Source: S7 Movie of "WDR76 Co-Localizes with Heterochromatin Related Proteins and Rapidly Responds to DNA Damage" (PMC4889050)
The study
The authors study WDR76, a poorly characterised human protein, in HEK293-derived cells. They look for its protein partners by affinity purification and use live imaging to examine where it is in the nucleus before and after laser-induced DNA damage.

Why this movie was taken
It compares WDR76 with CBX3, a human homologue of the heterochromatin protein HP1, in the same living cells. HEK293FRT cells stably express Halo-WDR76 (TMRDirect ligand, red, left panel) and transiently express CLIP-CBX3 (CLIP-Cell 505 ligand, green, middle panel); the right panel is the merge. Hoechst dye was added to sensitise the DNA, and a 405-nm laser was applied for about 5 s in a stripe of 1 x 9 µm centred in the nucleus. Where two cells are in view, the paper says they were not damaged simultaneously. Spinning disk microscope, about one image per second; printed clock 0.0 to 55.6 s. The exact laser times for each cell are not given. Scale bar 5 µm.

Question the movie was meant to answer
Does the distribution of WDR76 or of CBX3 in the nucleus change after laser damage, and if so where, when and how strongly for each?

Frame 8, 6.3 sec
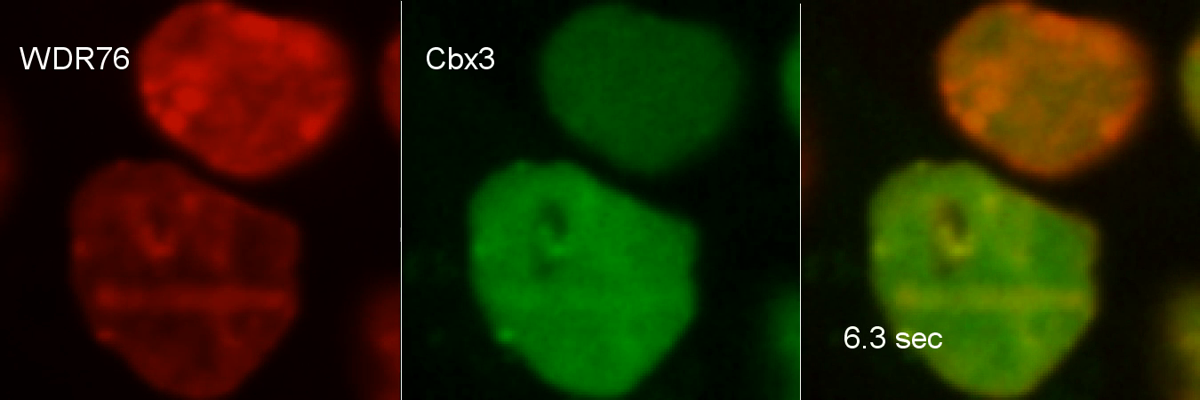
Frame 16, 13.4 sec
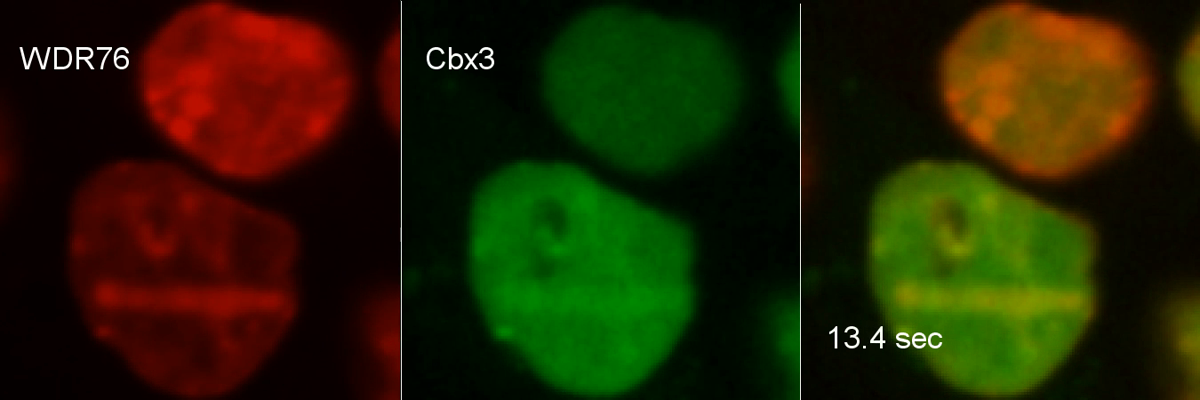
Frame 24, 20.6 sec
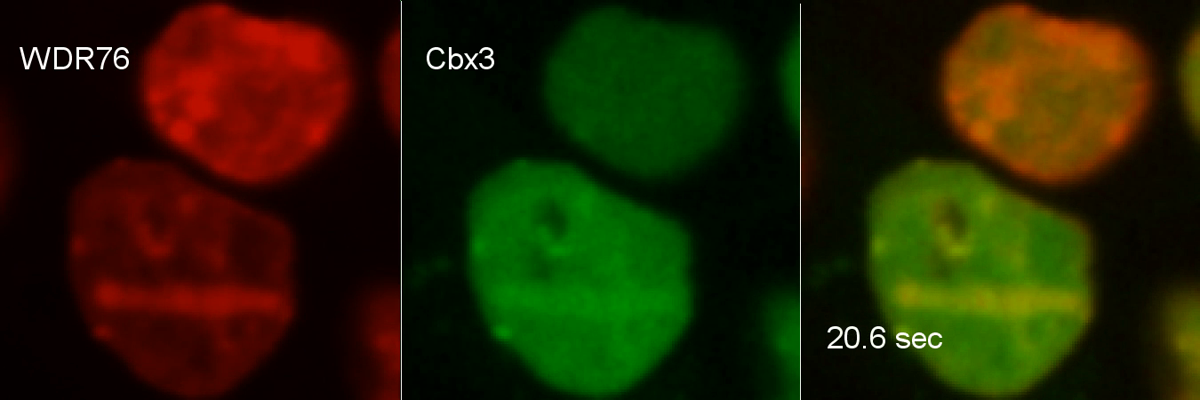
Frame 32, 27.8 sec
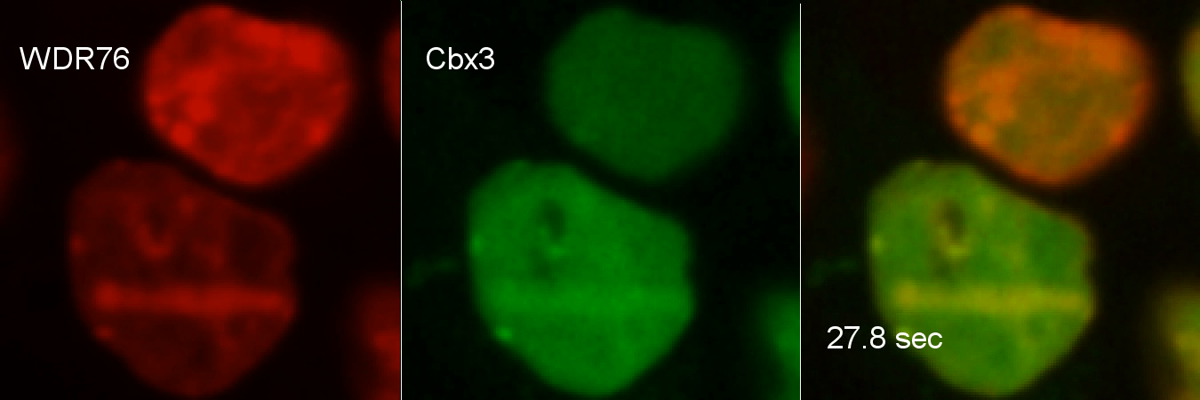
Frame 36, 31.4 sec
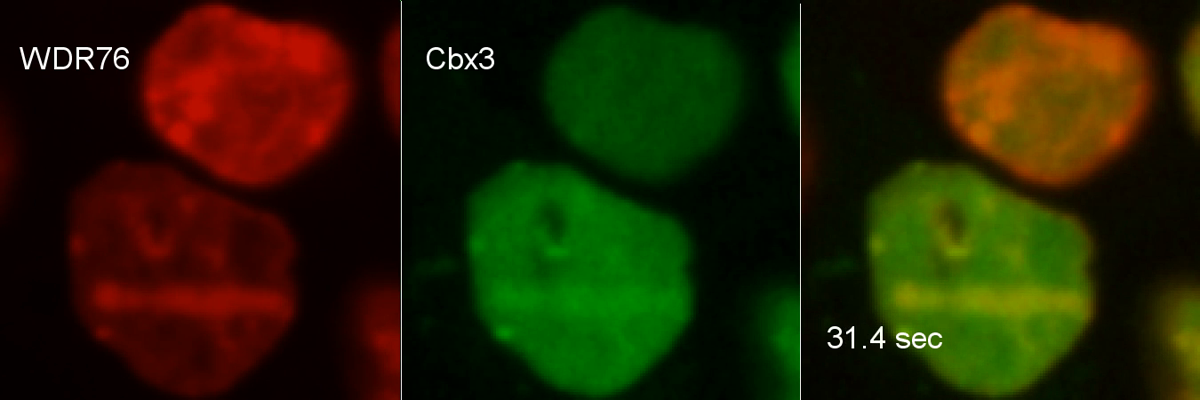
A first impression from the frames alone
CBX3 gains a similar fraction in both nuclei despite very different CBX3 and WDR76 levels. Seen: CBX3 starts far lower in the second nucleus and WDR76 starts higher. Yet by the notes' measurements CBX3 ends up enriched by about 20% in the second nucleus and about 16 to 25% in the first. Inference: the gain scales with the local CBX3 pool. That does not fit a small fixed set of sites, or delivery in proportion to WDR76. It fits unsaturated weak binding. It would also fit a change in the chromatin itself, such as relaxation opening accessible volume, which could trap almost any mobile nuclear protein a little. The weak CBX3 line may therefore report a physical state of damaged chromatin rather than specific HP1 recruitment.

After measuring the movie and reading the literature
CBX3 laser-stripe gain differs between two nuclei
A heterochromatin protein, CBX3, builds up weakly along the laser line in both nuclei of this movie, but at the same time after damage the one with less CBX3 gains nearly twice the fraction (about 34-38% against 19-20%), so the claimed equal fraction does not hold for this pair, and the paper already plots this question for ten cells.

HP1-family proteins such as CBX3 gather at damaged chromatin. The first reader saw two nuclei with very different CBX3 and WDR76 levels reach a similar fractional CBX3 gain, and inferred that gain scales with the CBX3 pool, perhaps because damaged chromatin loosens.

The tests that the mechanism needs (an inert CLIP protein, CBX3 mutants, WDR76 depletion, single-labelled cells) are absent from these movies. What follows is one pair of nuclei.

The stripe is real in 2 of 2 nuclei. The lower is hit between frames 1 and 2 and the upper between 36 and 37; both darken, refill and exceed their flanks. Before its hit the lower nucleus has about 2.5 times more CBX3 and less WDR76.

The equal fraction fails in this pair. About 22-26 s after each hit, CBX3 relative to flanks is 1.20 in the lower and 1.38 in the upper nucleus, with a pre-hit null of 0.96-1.03; a second ROI and background choice gives 1.19 and 1.34. Whole-nucleus normalisation gives 1.10 and 1.22. The reader's numbers probably mix times or normalisations (inference). Absolute gains, 19.6 and 15.1, are nearer to equal.

Evidence against my reading comes from bleed-through. Red-only cells elsewhere show 1-2%, but S7 itself only allows limits of 10-14%, and subtracting 14% leaves 1.11 and 1.15. Hoechst photoconversion is another additive artefact; the dark start and slow filling argue against it as the main source. In the lower nucleus CBX3 gain rises late while WDR76 gain declines, so green is not just leaked red.

Four other movies contain two hit nuclei (CBX1, XRCC5, PARP1, RPA1). The dimmer nucleus gains the larger fraction in 4 of 4, but intervals overlap in every pair, pools differ little, and in 3 of 4 the dimmer nucleus was hit second. They neither establish nor exclude equal fractions.

The source paper already asks the question: it states that relative fluorescence did not affect R(t), and S2B Fig plots ten CBX3 cells at about 1.09-1.34. What it leaves open is CBX3 gain against WDR76 in the same cell. Relaxation that opens access for DNA-binding proteins is established elsewhere, not for CBX3 here.

Verdict: weak CBX3 recruitment confirmed in two nuclei; similar fraction not confirmed at matched time in one pair; mechanism untested. The general point is in the source paper.

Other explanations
1. Gain proportional to the CBX3 pool: unsaturated binding or relaxed chromatin (first reader). Needs equal fractions; 1.20 v 1.38 in 1 pair. Not refuted: 4 of 4 other pairs have overlapping intervals, S2B shows no evident trend for CBX3, and the 14% bleed correction would restore near-equality. Relaxation does raise association of DNA-binding proteins, but its test, an inert protein, is absent. About 12%.
2. Limited sites, or delivery related to WDR76. For: absolute gains nearer to equal; dimmer nucleus higher in all 5 pairs counting S7. Against: late CBX3 and WDR76 trends diverge in the lower nucleus; gains correlate weakly along the stripe (r 0.20-0.35); no CBX3 trend in S2B. About 12%.
3. Red bleed-through. Needs single-labelled cells under S7 settings: not available. Red-only cells in three other movies show about 1-2%; in S7 at most about 10% at a left-edge cell that may express CBX3 and 14% from texture, which includes real co-localisation. Methods used alternating excitation and a 500-550 nm filter. As main cause about 6%; as a partial contributor likelier.
4. Hoechst green photoproduct, a known false positive that would add similar absolute amounts. Needs a hit cell without CLIP: not available. Against: stripe starts dark (0.77-0.79) and fills over 10-20 s. A constant part is not excluded. About 10%.

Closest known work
PMC4889050 (source; opened): nearest. Same nuclei and the same fraction-against-expression question on ten CBX3 cells. Left over: only that this one pair differs at matched time, and the unplotted relation to WDR76.
PMC6284507 (opened at passages): I-I0 assumes recruited amount independent of starting level, I/I0 gives relative fluorescence; links heterogeneity to expression. Different proteins.
PMC12276361 (opened at passages): relaxation within seconds makes DNA accessible and lets a DNA-binding sensor accumulate. Same idea as the relaxation reading, not CBX3.
PMC6392149 (opened at passages): Hoechst photoconversion by a 405-nm laser gives false green signal; higher power, other cells.
PMC5358341 (opened at passages): HP1gamma/CBX3 recruits NIPBL to double-strand breaks; no dose scaling of CBX3 in the passages read.
PMC4293114 (opened at passages): HP1beta at UVA-irradiated chromatin in mouse cells.

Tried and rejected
Drift: centroids move only a few pixels. Saturation: green not clipped in the lower nucleus, red near its ceiling in the upper. Background offset, flank position, pre-hit reference, column bootstrap, pre-hit null, whole-nucleus normalisation and bleed subtraction. No background of 0-15 equalises the fractions; bleed subtraction at 14% almost does. Stripe widths (green 26-30 px, red 25-33 px) did not discriminate, and edge columns are unreliable. The automatic hit-finder failed on RPA1; hit frames were set by eye from profiles and remeasured. My first reading that XRCC5 pairs were exactly equal and others unequal was too strong: with intervals all four overlap. Literature searches for an inert-protein control gave nothing on point.

